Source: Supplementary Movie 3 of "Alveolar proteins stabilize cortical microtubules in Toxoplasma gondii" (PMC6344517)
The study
The authors ask what GAPM proteins do. These are membrane proteins of the alveoli, flattened vesicles beneath the parasite's plasma membrane. GAPM1a was tagged at its own gene with mNeonGreen plus an auxin-inducible degron (GAPM1a-AID), so that adding the plant hormone IAA triggers its degradation.

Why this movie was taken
GAPM proteins had been linked to the gliding motor, so motility was tested after short treatment. GAPM1a-AID tachyzoites were treated for 4 h while inside host cells (the legend does not name the drug; IAA from the text), then placed on poly-lysine-coated coverslips and allowed to glide. Supplementary Movie 2 is the untreated counterpart. Left panel: green fluorescence alone, presumably the mNeonGreen tag on GAPM1a (channel not stated in the legend). Right panel: the same field, green over a greyscale transmitted-light image. The printed clock runs from 1 to 67 s over 67 frames, about one per second. Scale bar 5 µm.

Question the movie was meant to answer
Do parasites treated this way move on the coated surface, and if so, how?

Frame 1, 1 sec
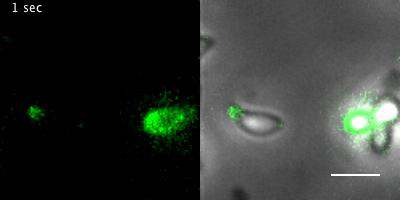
The subject is the *Toxoplasma* tachyzoite, a polarised, normally crescent-shaped cell. Beneath its plasma membrane lie the flattened alveoli, spanned by GAPM proteins and underlain by a basket of cortical microtubules running back from the apical end. In established models, myosin A, anchored to the alveoli, drives actin rearward; actin is coupled to adhesins secreted apically and bound to the substrate, so the parasite slides forward. Microtubules and alveolar cytoskeleton give the cell the curved shape and stiffness that channel this force into circular or helical paths. The experiment asks whether gliding survives loss of GAPM1a, and whether its form changes.

The isolated central tachyzoite is plump and about 5.5-6 µm long, shorter than the roughly 7-8 µm crescent gliding in the untreated companion movie, so its cortex may already be altered. It lacks the GAPM1a signal that fills the untreated cell from end to end, consistent with degradation; signal persists mainly in a patch at one narrow end, with a very faint spot at the other. In the study's time course of IAA-treated intracellular parasites, the last GAPM1a signal sits at the outward-facing, apical ends after 77-154 min, so this patch is probably undegraded apical GAPM1a and marks the front. The neighbouring clump is bright in both channels; its strong signal may be incomplete depletion, or autofluorescence from dying cells. One frame cannot show whether any parasite is gliding.

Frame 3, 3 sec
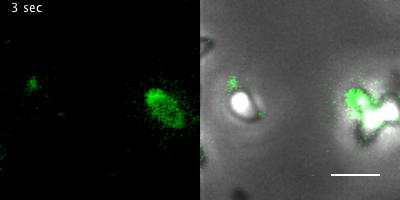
The central tachyzoite is moving, so the treated parasite can still generate force. Over 2 s its posterior end advances about 2.5 µm, about 1.2 µm/s, which is within the range reported for tachyzoite motility in a gel (mean 0.58, maximum about 2 µm/s; PMC3906025). The patch-bearing end leads and the opposite end follows while the long axis turns about 30°. Nearby bodies stay in place, arguing against drift or flow. The leading end is therefore probably apical, with actomyosin pulling adhesins rearward from it. At 2 s a narrow tip protrudes past the patch; by 3 s the body looks short and very bright, probably because its front has lifted off the glass rather than because it rounded up. Lifting would suit helical gliding, but a turn this brief could also begin a circle or a pivot.

The strongly fluorescent cell in the clump also swings to a new angle. That weakens my suggestion that it is dying, although its neighbours could be pushing it.

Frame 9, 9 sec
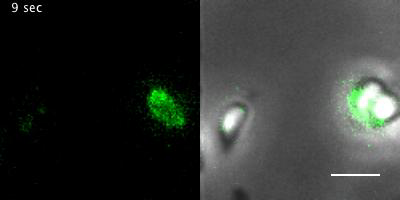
The treated tachyzoite's run ends after 3 s and it now goes almost nowhere: it pivots and tips around its posterior end. Its rear, which had advanced about 2.5 µm by 3 s, moves another 1.5 µm and then stays within about 1 µm from 5 s, while the patch-bearing end swings through several micrometres, out to one side at 5 and 7 s and round to a different side at 8 s. The cell alternates between a compact bright profile, probably upright, and an elongated one lying flatter, clearest at 7 s. Swings this large within a second exceed what I would expect from Brownian rocking, so the motor is probably working without sustained forward travel. This resembles twirling, in which a tachyzoite stands on its posterior end and rotates (PMC3906025), but one frame per second leaves the direction and rate uncertain.

The patch fades and returns too quickly for degradation; it is probably moving through focus.

In the clump, a neighbour abruptly reorients between 6 and 7 s, so it may be motile too.

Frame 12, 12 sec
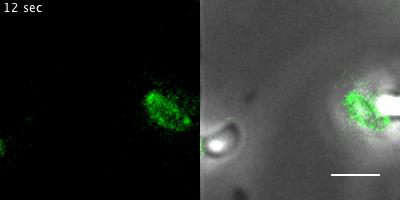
The treated tachyzoite now moves away, patch-bearing end first, so losing most detectable GAPM1a signal has not abolished translocation. At 10 s it lies flatter and the patch reappears at one end, supporting a focus effect rather than degradation. From 10 to 12 s that end leads round a bend to the edge of the field while the opposite end follows about 2 µm behind its earlier position. The body covers roughly 2.5 µm, about 1.2 µm/s, and looks more crescent-like than at the start, so some cortical curvature remains. Stationary debris argues against drift. This curved, polarised movement fits actomyosin-driven gliding and strengthens the case that the patch-bearing end is apical, but is too short to call circular gliding. Any posterior tether suggested at 9 s was therefore temporary, if it existed.

In the clump, the fluorescent cell keeps an oval outline with patchy brighter edges, which favours incompletely depleted alveolar GAPM1a over autofluorescence. Its phase-bright neighbour swings away, probably under its own power.

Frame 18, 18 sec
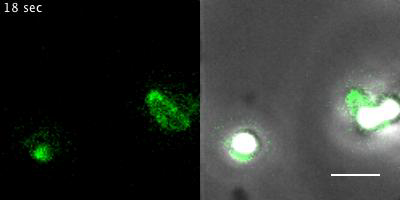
The treated tachyzoite does not continue its glide: it reverses its heading, returns about 2.5 µm from the edge of the field, then pivots on the spot. By 13 s the body is compact, probably tipped off the glass. By 14 s it lies flat with the patch-bearing end facing roughly the opposite way, a reversal too fast for slow wandering. The cell's polarity is unchanged, since the patch is still at the front; the whole parasite has swung round while tipped up. From 14 to 17 s the faintly marked rear stays within about 1 µm while the front curls round by roughly 20-30°, and by 18 s the cell has reared into a round, bright profile, probably upright. The motor therefore probably still generates force, but adhesion or cell orientation does not convert it into steady progress. The escape I described at 12 s was a brief excursion.

A tapered tip extends past the patch at 14 and 15 s, so the patch sits just behind the tip of a probably apical end. The crescent at 16 s shows that curvature persists.

In the clump, the fluorescent cell stays put with a clearer peripheral outline, while its phase-bright neighbour keeps shifting over it.

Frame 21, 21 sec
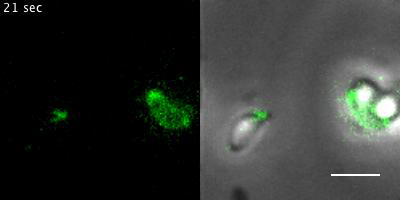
The treated tachyzoite tips from its probably upright pose onto the glass, then pauses: most of the motion falls between 18 and 19 s, and from 20 to 21 s it barely moves. The round profile becomes an oval just under 6 µm long with a tapered end, so the earlier rounding was orientation rather than a loss of shape. Its patch lies about 2 µm off the tapered tip at 19 s but on it from 20 s, probably because the two channels were captured moments apart during a fast swing, not because material detached. The stillness could mean the motor is idle or stalled against firm attachment along the cell's side; normal tachyzoites also pause.

The faint spot at the opposite, probably posterior, end, present since 1 s, is clear again at 20 and 21 s, while the sides between patch and spot carry almost no signal. It may be residual GAPM1a or autofluorescence, so loss along the sides may be more complete than at the ends.

In the clump, a phase-bright neighbour swings across the fluorescent cell, whose profile broadens and bends, perhaps because it is pushed or rolls.

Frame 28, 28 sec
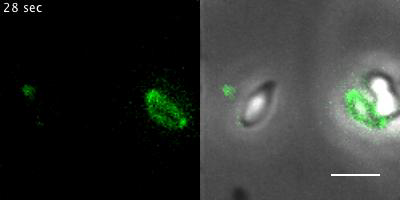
The treated tachyzoite resumes moving after its pause, and does so by repeatedly rearing and toppling rather than gliding. It is flat at 21 s, round and bright (probably upright) at 23 s, flat by 25 s, upright again at 27 s and flat at 28 s. Its motor is therefore probably still producing force, with attachment concentrated at the posterior end. That end is not fixed: it creeps about 2.7 µm over 7 s, well below the brief excursion speeds.

At 28 s the patch lies nearly 5 µm from the tapered tip, yet the faint posterior spot still matches its end of the cell. This suggests the front swung between the two channel exposures while the rear stayed put, which also supports real posterior residual signal. The patch is offset to the same side at 25, 26 and 28 s, hinting at a consistent rotation sense, as in twirling, though sampling is too sparse to prove it.

In the clump, the fluorescent cell shows a clearer rim, strengthening the case for retained alveolar GAPM1a as its neighbours shift off it.

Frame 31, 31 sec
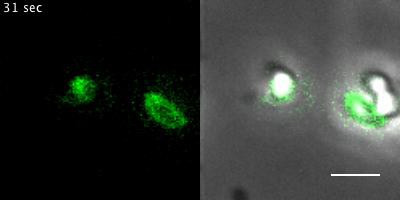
The treated tachyzoite pivots about its rear, breaks away in a short forward lunge, then rears up again. At 29 s its posterior end has hardly moved while the patch-bearing front sweeps round. By 30 s the whole crescent, rear included, has shifted about 2.5 µm with the patch leading, so the rear attachment probably released. At 31 s it is round and bright, probably upright, so this lunge too is brief.

The patch lags the tip at 28 and 29 s, and the rear spot lags the rear at 30 s. If fluorescence was captured just before transmitted light, all three lags fit one continuous clockwise swing, as viewed here. Normal tachyzoites twirl clockwise on the posterior end (PMC3906025), and the untreated companion parasite pivots with the same clockwise sense in its movie. The rearing and pivoting may therefore be a normal motor program that depletion has left working, not a sign of lost side adhesion.

The broader GAPM1a-channel signal at 31 s probably comes from looking down the upright cell, with the patch out of focus, rather than new protein. The brighter neighbour stays in place.

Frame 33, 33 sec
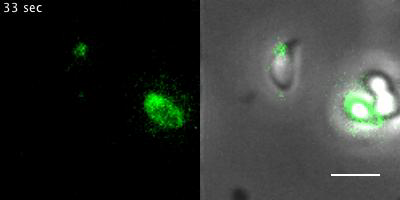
The treated tachyzoite topples from its upright pose by 32 s and then advances patch-end first, so the motor probably still drives short forward steps between rearings. Lying flat, it is again about 5 µm long, and its broad GAPM1a-channel signal has shrunk to the patch and a faint posterior spot, supporting orientation rather than new protein. From 32 to 33 s the rear moves forward by about 1.2 µm, so it is not firmly anchored.

The patch lies nearly 2 µm to the same side of the tip in both frames, as before. With fluorescence captured first, that fits another clockwise swing. At 32 s the rear spot is offset to the same side too, so the cell is probably shifting bodily as well as pivoting. At 33 s the apical tip bends sharply clockwise; the front is still curved or flexible.

The brighter neighbour broadens and its rim becomes less distinct, probably because it tilts or rolls, but it does not travel.

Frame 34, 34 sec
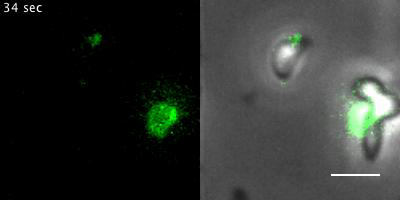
The treated tachyzoite continues its short forward run, with the rear again following the patch-bearing front instead of holding as a pivot. The posterior end advances about 1.2 µm in this second, close to its pace from 32 to 33 s, while the long axis turns roughly 15° clockwise. The patch now sits about where the bent tip lay at 33 s, which supports the idea that fluorescence trails a continuing clockwise swing. Force is therefore probably reaching the substrate for now, but the body looks shorter and brighter at its centre, so it may be starting to rear again.

In the clump, the fluorescent cell reared and then toppled within this second. Its GAPM1a signal is compact, as from an upright cell, but in the slightly later transmitted-light view its former profile has gone and a slender parasite about 5 µm long extends from the same spot. This slender parasite is therefore probably the fluorescent cell itself, fallen onto its side between the two exposures, not a separate depleted parasite. A cell that retains GAPM1a can thus rear and topple too.

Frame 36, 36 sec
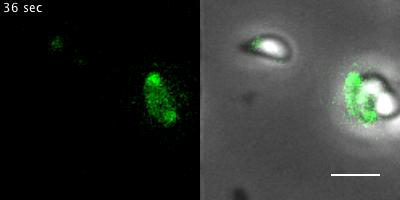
The treated tachyzoite's forward run stops, and the cell rears and topples again with its front facing a new way. At 35 s it is round and bright, probably upright; by 36 s it lies flat as a teardrop nearly 6 µm long with the patch behind its tapered tip, more than 100° from its heading at 34 s. The rear has moved about 2.5 µm, so it was not a fixed pivot. The motor probably still works, but contact along the cell's side does not last. If fluorescence is captured first, the offsets of patch and rear spot at 36 s fit a small counterclockwise shift. This is an exception to the clockwise swings so far, and patch and rear spot are still foreshortened to about 3 µm apart, so it may be the end of the topple rather than a reversed pivot.

The fluorescent neighbour sweeps clockwise about its base through roughly 160° in 2 s: the slender body seen at 34 s appears next as a rimmed, elongated cell with signal brightest at its free end at 35 s, then swung further in that second's transmitted-light view, and further again by 36 s. A sweep this fast and one-directional about one end resembles twirling, so the cell is probably moving itself, with GAPM1a still in its alveoli.

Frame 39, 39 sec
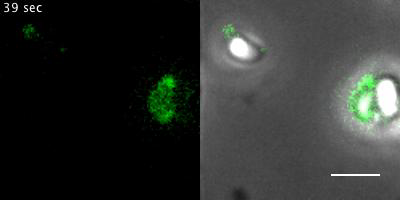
The treated tachyzoite makes another short forward run, patch-bearing end first, then begins to lift its front again. From 36 to 39 s its rear follows the front by about 2.5 µm, slowly at first and then at about 1.4 µm/s, while its heading turns roughly 20° clockwise. At 37 and 38 s it lies flat as a crescent with patch and tip aligned, and it turns toward its concave side, as expected if side contact lets motor force follow the cell's curvature. By 39 s the body is short and bright and the patch lies beyond it, so the front probably lifted between exposures.

Run, rear, run is now a repeated pattern. In normal helical gliding a tachyzoite also advances in a clockwise arc, lifts its apical end and flips back to begin again, whereas circular gliding runs counterclockwise (PMC3906025). This run therefore looks like a short helical stroke, but the next stroke does not keep the course: the heading was reset at 36 s.

The fluorescent neighbour turns modestly and becomes crescent-like, its rim still supporting retained GAPM1a.

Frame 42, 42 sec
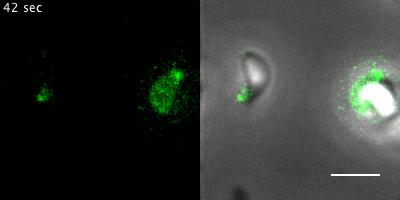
The treated tachyzoite completes the rearing that began at 39 s and topples with its front facing almost the opposite way, so the last run's course is lost. Its ground is not: the rear still lies nearly 4 µm from where it was at 36 s. At 40 s the cell is round and bright with broad GAPM1a-channel signal, probably upright. By 41 s it lies flat, its heading changed by about 125°, with the patch at the new front and the faint spot at the rear. The rear spot has shifted about 1.5 µm since 39 s, so any contact there was not fixed.

From 41 to 42 s the body moves only about 1 µm and settles into a dimmer, flatter crescent, its front curling toward the concave side. Cortical curvature therefore still shows when the cell lies on its side, but no sustained curved glide follows. The motor probably works without lasting side contact.

The fluorescent neighbour tilts modestly and concentrates signal at one end by 42 s, resembling this patch; retained GAPM1a may be enriched there, or that end may simply be in focus.

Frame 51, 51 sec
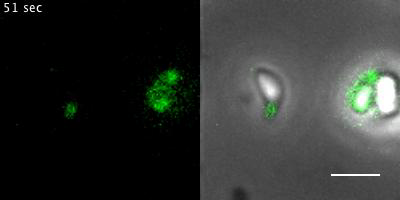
The treated tachyzoite twirls about its rear instead of gliding. Its front faces one way at 43 s, about 125° away at 45 s, and is back near the first heading by 47 s, while the rear creeps only about 1 µm. If fluorescence is captured first, patch and tip step clockwise through successive exposures from 45 to 48 s, with the patch trailing the tip by about 2 µm at 46 and 47 s, so this part was one clockwise sweep of roughly 125°. The upright passage before 45 s is not resolved, but a full clockwise turn in about 4 s would fit. Normal tachyzoites twirl clockwise on the posterior end (PMC3906025), and the untreated companion parasite does so with the same cycle of swing, rearing and toppling, every 3-4 s. Motor and rear adhesion therefore probably still work, and this behaviour alone is no sign of a defect.

It rears into a round profile by 49 s, topples by 50 s and has swung further clockwise by 51 s, having drifted only about 2 µm since 42 s.

The fluorescent neighbour hardly travels. By 51 s it is more compact, and its GAPM1a signal borders its phase-bright centre, supporting alveolar retention.

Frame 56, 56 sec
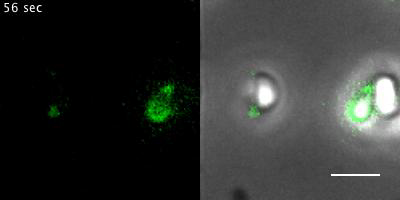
The treated tachyzoite rests on its side for about 3 s, then lifts off without having glided. From 51 to 54 s it keeps a clear crescent shape with almost no displacement. Side contact and curvature can therefore coexist here without forward travel; the motor may be idle or stalled, or that contact may not transmit its force.

Movement resumes at 55 s. By 56 s the patch-bearing front has swung over 1 µm clockwise, toward the concave side, and the body is short and bright. The rear spot stays within about 0.3 µm throughout, so the posterior end is probably the main attachment, held longer than in earlier cycles. Patch and rear spot remain nearly 4 µm apart at 56 s, so the cell was probably not yet upright during the fluorescence exposure; it may have reared just afterwards.

The fluorescent neighbour shifts lengthwise by about 1 µm, mostly after 54 s, while the phase-bright parasite beside it barely moves. That favours the neighbour's own motility over pushing, though hidden contacts remain possible.

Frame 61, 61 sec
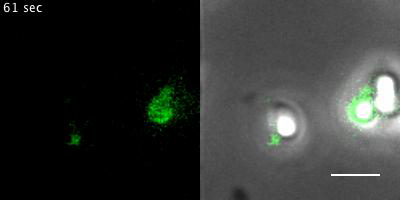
The treated tachyzoite rears, topples and then runs forward, so its motor probably still translocates it between rearings. The cell holds its pose at 57 s. That weakens my idea that it reared just after the 56 s fluorescence exposure: it was probably paused, partly lifted or arched. The distance between patch and rear spot then shortens from nearly 4 µm at 56 s to about 3 µm at 58 s as the profile rounds, consistent with progressive lifting.

By 59 s it lies flat, its heading changed by only about 40°, so this time toppling does not reverse its course. From 59 to 60 s the rear follows the patch-bearing front by about 1.5 µm, while the heading swings roughly 20° clockwise. By 61 s the body has moved over 3 µm since 56 s but is again short and bright, so the run is probably ending in another lift.

The fluorescent neighbour stays put and becomes slightly more compact, its signal still bordering the phase-bright centre.

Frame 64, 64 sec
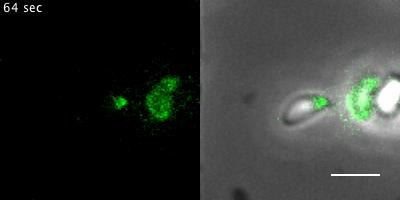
The treated tachyzoite ends its run in another lift, as expected at 61 s, then topples with a new heading. At 62 s broad GAPM1a-channel signal is followed by a body already tilting down, suggesting that the cell was still upright during fluorescence exposure. By 63 s it lies flat, its patch-bearing front about 100° from its earlier direction. The posterior end has shifted about 2 µm since 61 s, so it again slides rather than serving as a fixed pivot. From 63 to 64 s the heading barely changes and the cell creeps forward by only about 0.5 µm, its patch now aligned behind the tapered tip. Lying flat therefore restores little forward travel here, consistent with poor force transmission or a brief pause.

Between 63 and 64 s the fluorescent neighbour opens from a compact profile into a crescent, probably by tipping onto its side. Its adjacent phase-bright parasite turns in the same second, so pushing remains possible for this step. After its fast sweep at 34-36 s, however, self-driven tipping is plausible, and it means that tipping alone cannot be attributed to GAPM1a loss.

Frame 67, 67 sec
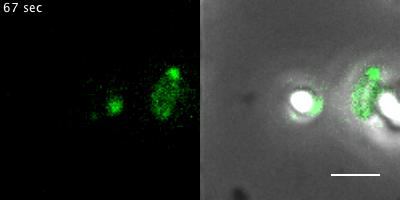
The treated tachyzoite makes one more short forward move and then rears on its posterior end, so the movie ends in the same cycle rather than a sustained glide. Its rear follows the front by about 1.5 µm from 64 to 66 s, while the front arches toward the concave side and the body shortens. From 66 to 67 s the rear spot shifts only about 0.5 µm while the patch draws back over 1.5 µm toward it and the profile turns round and bright, as expected if the front lifts over a held rear.

The treated parasite therefore moves, in brief runs, pivots and rearings without a lasting course. Its motor and rear adhesion probably work. Rearing and pivoting also occur in the untreated companion parasite, so they need no defect; what that parasite shows and this one does not is a glide of many seconds. Loss of GAPM1a may shorten runs by weakening the cortex that guides them, though one cell cannot prove this.

The fluorescent neighbour shows a bright pole from 65 s on, above weaker signal along its body, as it did at its free end at 35-36 s. That favours a polar GAPM1a-tag pool; in the IAA time course the apical ends are likewise the last to lose signal, so autofluorescence is less likely.

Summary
A tachyzoite glides when myosin A, anchored at the alveoli, drives actin and linked adhesins rearward; the cortex and its microtubules give the cell its curvature. Here the isolated tachyzoite has lost GAPM1a signal along its sides but keeps moving, with a signal patch at its probable apical end. It alternates three behaviours. It makes short runs, patch first, at roughly 1-1.5 µm/s (1-3, 10-12, 32-34, 36-39, 59-61 s). It pivots about its rear, nearly always clockwise (7-8, 28-29, 45-48 s). It rears into a round, bright profile and topples, often with a new heading (18, 23, 27, 31, 35, 40, 49, 62, 67 s). It also pauses on its side (20-21, 51-54 s). It wanders about 10 µm between 18 and 34 s, but ends only about 5 µm from its start while debris stays fixed. The pivoting and rearing match twirling, in which normal tachyzoites stand on the posterior end and rotate clockwise (PMC3906025), so motor and rear adhesion probably work. A crescent outline persists when the cell lies flat, though at 5.5-6 µm it is shorter than the untreated companion parasite (7-8 µm). A neighbour in the clump retains rim-like signal and also rears, then sweeps about 160° clockwise around its base (34-36 s).

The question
The movie answers partly. The treated parasite clearly moves: its whole body, rear included, translocates patch first (1-3, 10-12, 36-39, 59-61 s). It does so in runs of 2-3 s, some of them clockwise arcs ending in a lift of the front, like single strokes of helical gliding (PMC3906025), broken by twirling. No sustained circular or helical glide appears. Loss of most detectable GAPM1a therefore does not abolish motility here. The untreated companion parasite glides about 18 µm in 12 s, then twirls with the same clockwise swing, rearing and toppling. Twirling is thus not evidence of a defect; the short runs may be, but one cell of each kind cannot show it. Frames one second apart leave the upright phases unresolved, and IAA treatment is inferred, not stated.

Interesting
The signal patch stays at the leading end throughout, with a faint posterior spot from the first second. In the study's IAA time course the apical ends are the last to keep GAPM1a, so the patch is probably GAPM1a that resists degradation; fairly high confidence for the patch, low for the posterior spot. Image untagged parasites, co-stain apical and posterior markers, and ask whether the retained apical pool is enough to support motility.

The rear often holds while the front lifts (54-56, 66-67 s), yet it slides at other times. The cell may switch readily between twirling and gliding, or weak side adhesion or a softened, shortened cortex may cut runs short; low confidence. Image contacts by TIRF or interference reflection in treated and untreated cells, compare run lengths and twirling time, and add cytochalasin D to test actin dependence.

The neighbour retaining rim-like signal rears, topples and sweeps round without leaving the clump (33-36 s, perhaps 63-64 s). Tipping and twirling probably do not require GAPM1a loss; moderate confidence, since neighbours touch it. Score isolated parasites by residual fluorescence against rearing rate and run length, at higher frame rates.

